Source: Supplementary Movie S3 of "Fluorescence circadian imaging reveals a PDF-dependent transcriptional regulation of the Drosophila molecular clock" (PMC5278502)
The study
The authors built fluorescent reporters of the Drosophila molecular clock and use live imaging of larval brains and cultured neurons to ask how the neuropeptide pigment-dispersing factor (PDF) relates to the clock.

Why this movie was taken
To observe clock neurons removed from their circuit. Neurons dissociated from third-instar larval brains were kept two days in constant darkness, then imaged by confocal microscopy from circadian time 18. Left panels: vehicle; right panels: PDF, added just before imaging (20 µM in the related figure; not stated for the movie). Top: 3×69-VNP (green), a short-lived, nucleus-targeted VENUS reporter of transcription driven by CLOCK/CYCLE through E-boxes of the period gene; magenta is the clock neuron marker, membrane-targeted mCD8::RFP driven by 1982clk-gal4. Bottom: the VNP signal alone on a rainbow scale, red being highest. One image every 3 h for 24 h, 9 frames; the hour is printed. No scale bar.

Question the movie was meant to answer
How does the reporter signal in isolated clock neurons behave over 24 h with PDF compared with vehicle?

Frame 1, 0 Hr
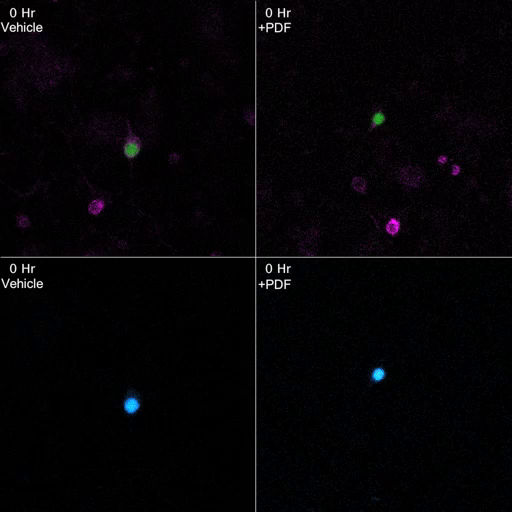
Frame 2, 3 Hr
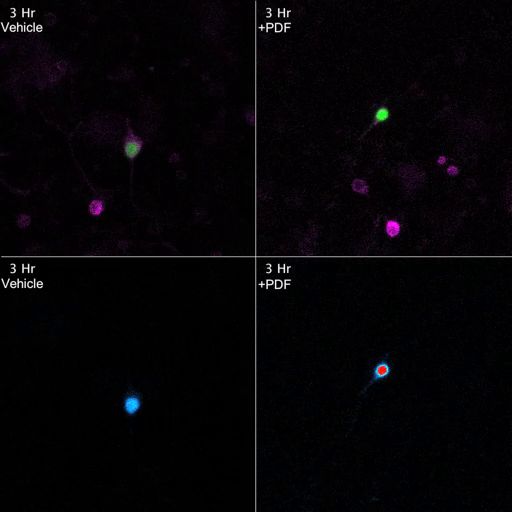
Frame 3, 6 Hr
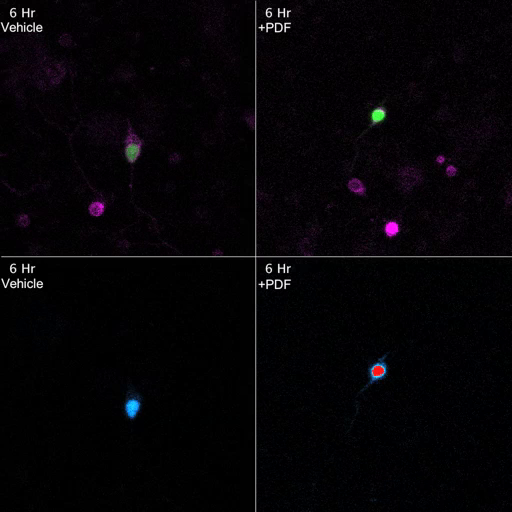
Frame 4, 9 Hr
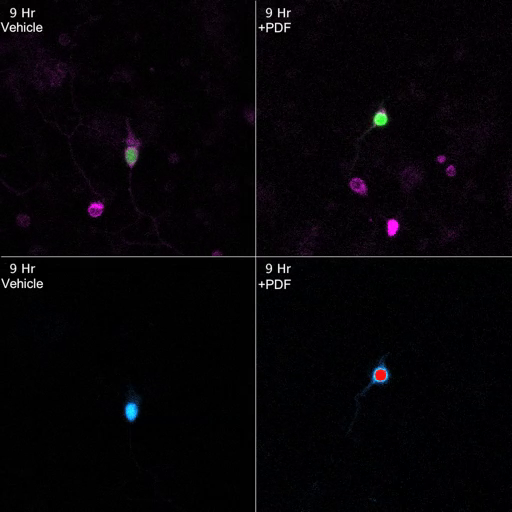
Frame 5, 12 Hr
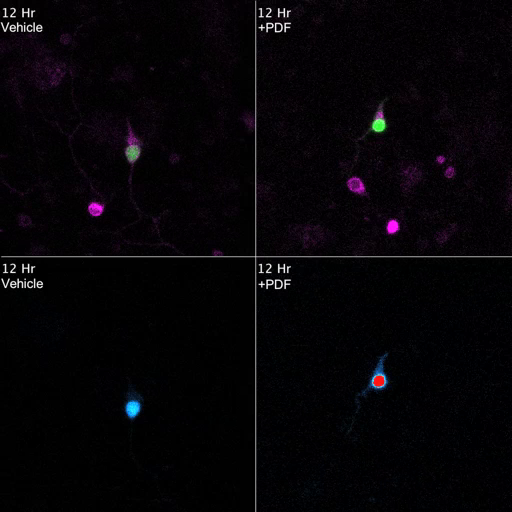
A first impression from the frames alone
One PDF addition gives a rise within 3 h and no sign of adaptation over 24 h. Seen: nuclear VNP goes from a lower-middle level to the top of the scale between 0 and 3 h. It stays there in every later frame while the saturated area and the soma and neurite signal keep growing. The matched vehicle neuron only drifts slightly upward. Established: PDF receptor signals through Gs and cAMP, and many GPCR responses desensitise. A bath peptide may also be degraded. Inference: either the receptor does not desensitise here, or a brief cAMP signal switched the cell into a lasting high-output state, or VNP clearance slowed. The rise and persistence span phases at which period transcription should normally be low.

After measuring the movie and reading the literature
Clock reporter keeps rising after one PDF dose
In one isolated fly clock neuron, the only bright reporter cell in its dish view, a clock-reporter signal roughly doubled within three hours of adding the neuropeptide PDF and stayed high for a day; the paper already plots such responses, and whether the receptor adapts was not tested.

The decisive tests are missing. No washout, antagonist, second-messenger imaging, peptide assay or constitutive reporter accompanies this movie, so whether the receptor desensitises cannot be judged.

What is seen concerns one neuron. It is the only bright reporter cell in the PDF well (1 of 1), with one vehicle neuron for comparison. It has no clipped pixels at 0 h, 37 at 3 h and 104 at 24 h. Its summed nuclear signal is at least 1.7 times its start at 3 h and at least 2.9 times at 24 h; a clipping-aware fit gives about 2 and 4. The vehicle neuron reaches 1.3. Background is steady. The observation is therefore confirmed for this cell.

Several measurements narrow it. Growth slows about fivefold after 9 h, so 'no sign of adaptation' is too strong, and clipping hides modest decline. None of three tracked marker-positive, reporter-dim cells in the same well shows a clear reporter rise. The membrane RFP marker climbs as well, 3.6-fold in the treated neuron and 2.2-fold in the vehicle neuron; only the early lead of green over red favours a reporter-specific effect.

The source paper already holds the result. Figure 5 plots 30 treated and 32 vehicle wild-type cells. The treated mean climbs for 24 h, significantly above vehicle from 15 h; TTX or GABA abolishes the excess, and pdfr mutants lack the late excess. Individual cells vary: many treated cells stay near baseline, at least 1 of 30 peaks and then falls, and 1 of 32 vehicle cells rises about 3.6-fold by 3 h. The text explains continued rise in explants by signalling that lasts while PDF is in the medium, and a later paper describes PDFR signalling as long-lasting with poor beta-arrestin2 recruitment. The supposed conflict with circadian phase falls away, because these cultures show no reporter rhythm.

I favour continued agonist with a slowly terminating receptor (about 0.55), as inference. A latch remains possible, since the peptide was non-amidated and perhaps short-lived. A cAMP-driven switch is disfavoured: a PKA-activating analogue left the reporter unchanged in explants. General recovery or cell-to-cell variation could explain much of this one cell.

A small leftover is that pdfr cells given PDF also sit above vehicle at 6-9 h in Fig. 5e before converging. It is unmarked for significance and the allele is hypomorphic, so I give it 0.1.

Verdict: real in 1 of 1 cell, plotted in the source, mechanism untested, low interest. A short pulse with washout, unclipped, beside a constitutive VNP, would settle it.

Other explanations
1. Latch or slow downstream state after a brief signal, about 0.2. For: possibly short-lived peptide; fast early rise then near-plateau. Against: no direct evidence. Test needed, pulse and washout: not run by the authors, not possible here.
2. Slower VNP clearance rather than more transcription, about 0.05. Against: VNP fluctuates in pdfr-null cultures, from which the authors argue against a general degradation defect; TTX block. Test needed, constitutive or E-box-mutant VNP: not found.
3. Recovery, growth or focus raising fluorescence generally, or chance cell-to-cell variation, as the main cause in this cell, about 0.2. For: RFP rises 3.63-fold against 2.96-fold (clipped) green; RFP rises in vehicle; 1 of 32 vehicle cells reaches about 3.6-fold by 3 h. Against: green leads red at 3 h (1.63 against 1.27), and treated and vehicle populations differ.
4. Clipping hides adaptation. This is a limit, compatible with any of the above: a large decay is excluded by the growing clipped area, a modest decline in production is not.

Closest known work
Nearest: PMC5278502 (source, opened): same experiment and time course, and the same persistence explanation stated for explants. What is left as new: only that this movie's RFP marker also rises and that growth slows after 9 h; neither is a discovery.
PMC5643464 (opened): same laboratory, reporter and culture; steady VNP rise without added PDF, fluctuation in pdfr null, inference that endogenous PDF constantly drives transcription; non-amidated peptide. Added-PDF test there used PER-TDT and was negative.
PMC9166358 (opened in passages): long-lasting PDFR signalling, poor beta-arrestin2 recruitment, phosphorylation sites that limit duration; readouts are not VNP.
PMC4182629 (opened in passages): long-lasting calcium responses to brief PDF in cultured cockroach neurons; other species and readout.
PMC4873338 (Klose 2016): not in the open collection, known through citations only.

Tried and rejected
A check boxes and fits were misplaced by the panel offset; discarded, redone in checks. The roughly 54-fold thresholded marker rise of one cell is a threshold effect; unthresholded 6.83. Gain step: rejected on steady background. Circadian-phase argument: rejected, no VNP rhythm in these cultures. cAMP switch: disfavoured by Fig. 4. Explant movies as controls: no PDF. First search for PDFR desensitisation gave unrelated GPCR papers; a second found PMC9166358.

